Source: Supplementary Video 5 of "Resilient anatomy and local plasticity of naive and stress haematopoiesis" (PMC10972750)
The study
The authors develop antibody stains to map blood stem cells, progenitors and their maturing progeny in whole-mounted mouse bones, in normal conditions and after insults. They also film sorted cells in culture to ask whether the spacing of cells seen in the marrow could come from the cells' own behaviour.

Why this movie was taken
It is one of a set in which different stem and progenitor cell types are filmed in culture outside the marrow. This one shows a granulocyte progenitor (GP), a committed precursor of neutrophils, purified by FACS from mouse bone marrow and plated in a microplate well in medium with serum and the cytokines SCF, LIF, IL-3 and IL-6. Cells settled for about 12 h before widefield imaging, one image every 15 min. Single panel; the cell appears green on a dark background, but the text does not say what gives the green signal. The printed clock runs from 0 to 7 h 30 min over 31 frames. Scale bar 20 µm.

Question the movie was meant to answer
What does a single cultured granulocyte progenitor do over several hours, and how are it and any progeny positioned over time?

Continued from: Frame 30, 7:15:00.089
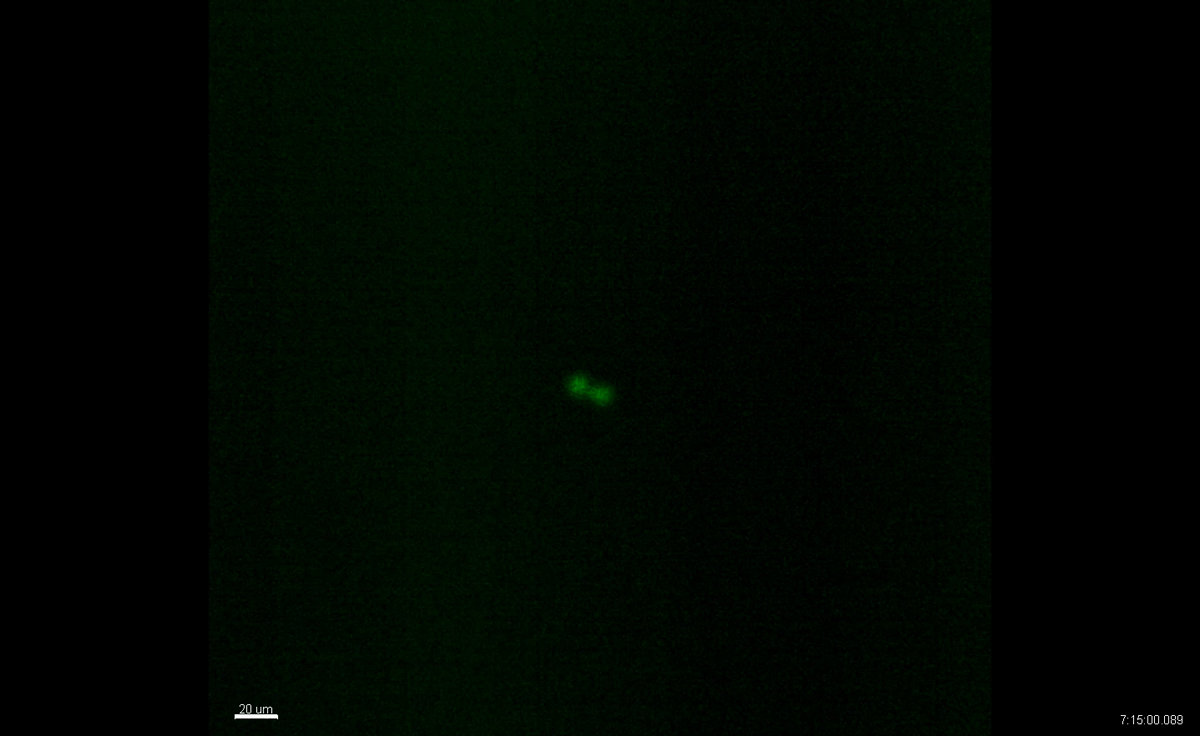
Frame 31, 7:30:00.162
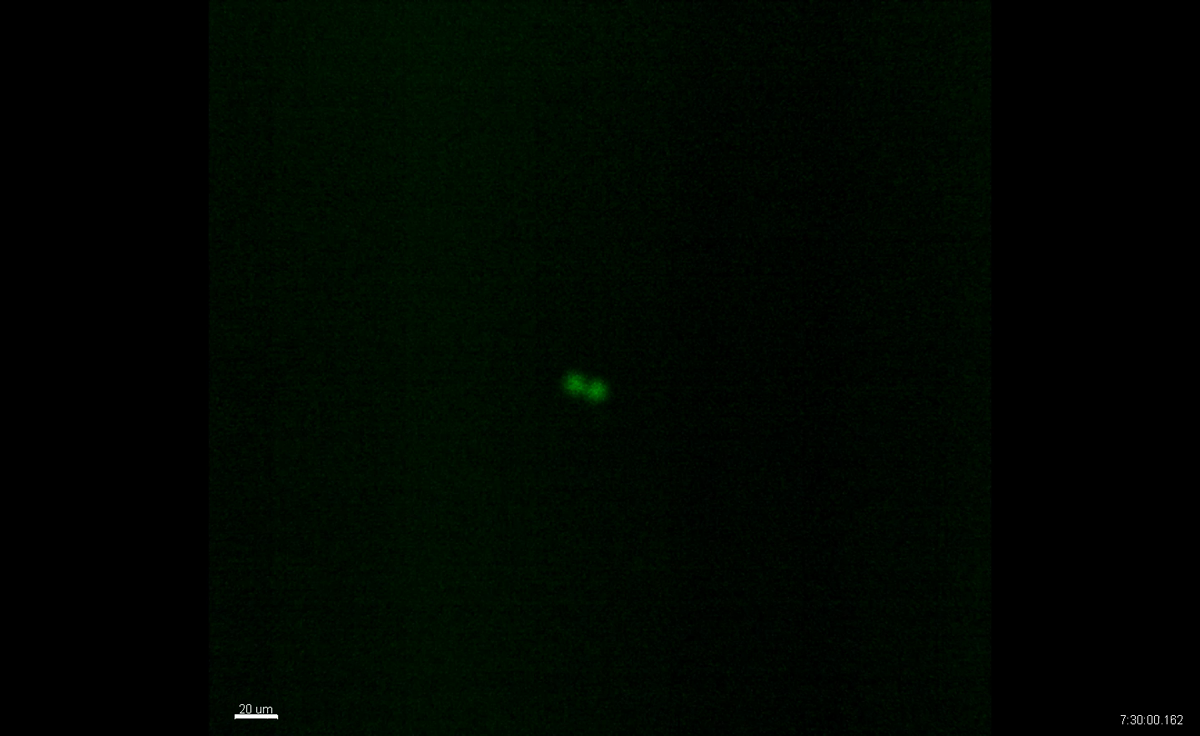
The daughters draw slightly together and end the movie still paired, at least 7 h 15 min after two lobes first appeared. The pivot cell moves about 3 µm and its sister about 2 µm in a broadly similar direction, so their centres close from about 11 to 10 µm while the axis turns by less than 10°. The cleft between them keeps about the same depth, so this looks like a small tilt or shared shift and gives no sign of a stretched tether recoiling. The move carries the pivot cell back to within about 1 µm of the place it has kept for most of the movie.

Over the whole movie, one progenitor probably divided once, and its daughters kept rearranging without dispersing, mostly by one swinging around the other. Siblings can therefore stay neighbours for hours without marrow around them, consistent with local clusters arising partly from the cells' own behaviour. One pair cannot show how general this is, or separate adhesion from low motility or a lasting midbody.

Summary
A granulocyte progenitor expands the neutrophil lineage by dividing, and where its daughters settle helps determine whether a local cluster forms. Here SCF and IL-3 probably support survival and cycling without marrow stroma. The single round cell at 0:00 became two similar lobes by 0:15, probably by finishing a mitosis already under way, and the waist deepened over the next hour. The daughters then stayed together until 7:30, with no second division seen.

Their link was flexible. Centres were mostly 9–11 µm apart, but the pair packed closer at 3:30 and 4:00 and into one body at 4:15, then reopened by 4:30, probably because one daughter rolled partly over the other. From about 1:30 one daughter apparently stayed within 2–3 µm of the same spot while its sister swung around it, sometimes back and forth (3:45–4:00) and once about 250° in one direction (5:15–6:15). A narrow neck at 5:45 did not lead to separation. The pair's centre ended only about 13 µm from the starting cell, and neither daughter showed a sustained crawling shape. Adhesion, low motility and a lasting midbody could each contribute.

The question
The movie answers this partly. It shows clearly that the progenitor gives rise to two cells that remain neighbours: one body at 0:00, two by 0:15, and a touching pair at 4:30, 6:30 and 7:30. They reposition around each other while staying near their birthplace, so surrounding marrow is not needed to keep these siblings together for about 7 h. Separation is possible in this kind of culture: in the same study's film of a monocyte–dendritic progenitor, the first two daughters were more than 100 µm apart about 6.5 h after dividing. This is consistent with clusters arising partly from the cells' own behaviour.

Division itself is inferred from the 15 min step; a stacked pair opening out is less likely. One pair cannot show how typical this is, whether contact outlasts the movie, or what holds the cells.

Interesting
First, the daughters turn abruptly yet stay joined (4:00, 5:30, 6:15). Flexible adhesion driven by cortical activity could do this, as could medium flow. I am confident of the changing axis, but not its cause or exact path. Imaging every 30 s with tracer beads, with and without a myosin II inhibitor, would separate these.

Second, one daughter is the pivot through nearly every turn (3:30–4:00, 5:00–6:30), suggesting siblings grip the well unequally. Confidence is moderate to high that a daughter always occupies that spot, since a pair spinning about its own centre would not leave one lobe in place; it is moderate that it is always the same daughter, because the lobes merged at 4:15. Grip as the cause is a guess. Labelling siblings differently and imaging their substrate contacts by TIRF or interference reflection would test it.

Third, the contact narrows, widens and narrows again (5:45, 6:15, 6:30), suggesting an adhesive patch that changes size or a flexible tether. Confidence is low given blur and focus changes. A midbody could last: fibroblasts take 2–3 h to cut theirs when attached and stall when detached (PMC5823655). Confocal imaging with membrane and midbody markers, then integrin blockade or laser cutting of any bridge, would distinguish adhesion from incomplete abscission.

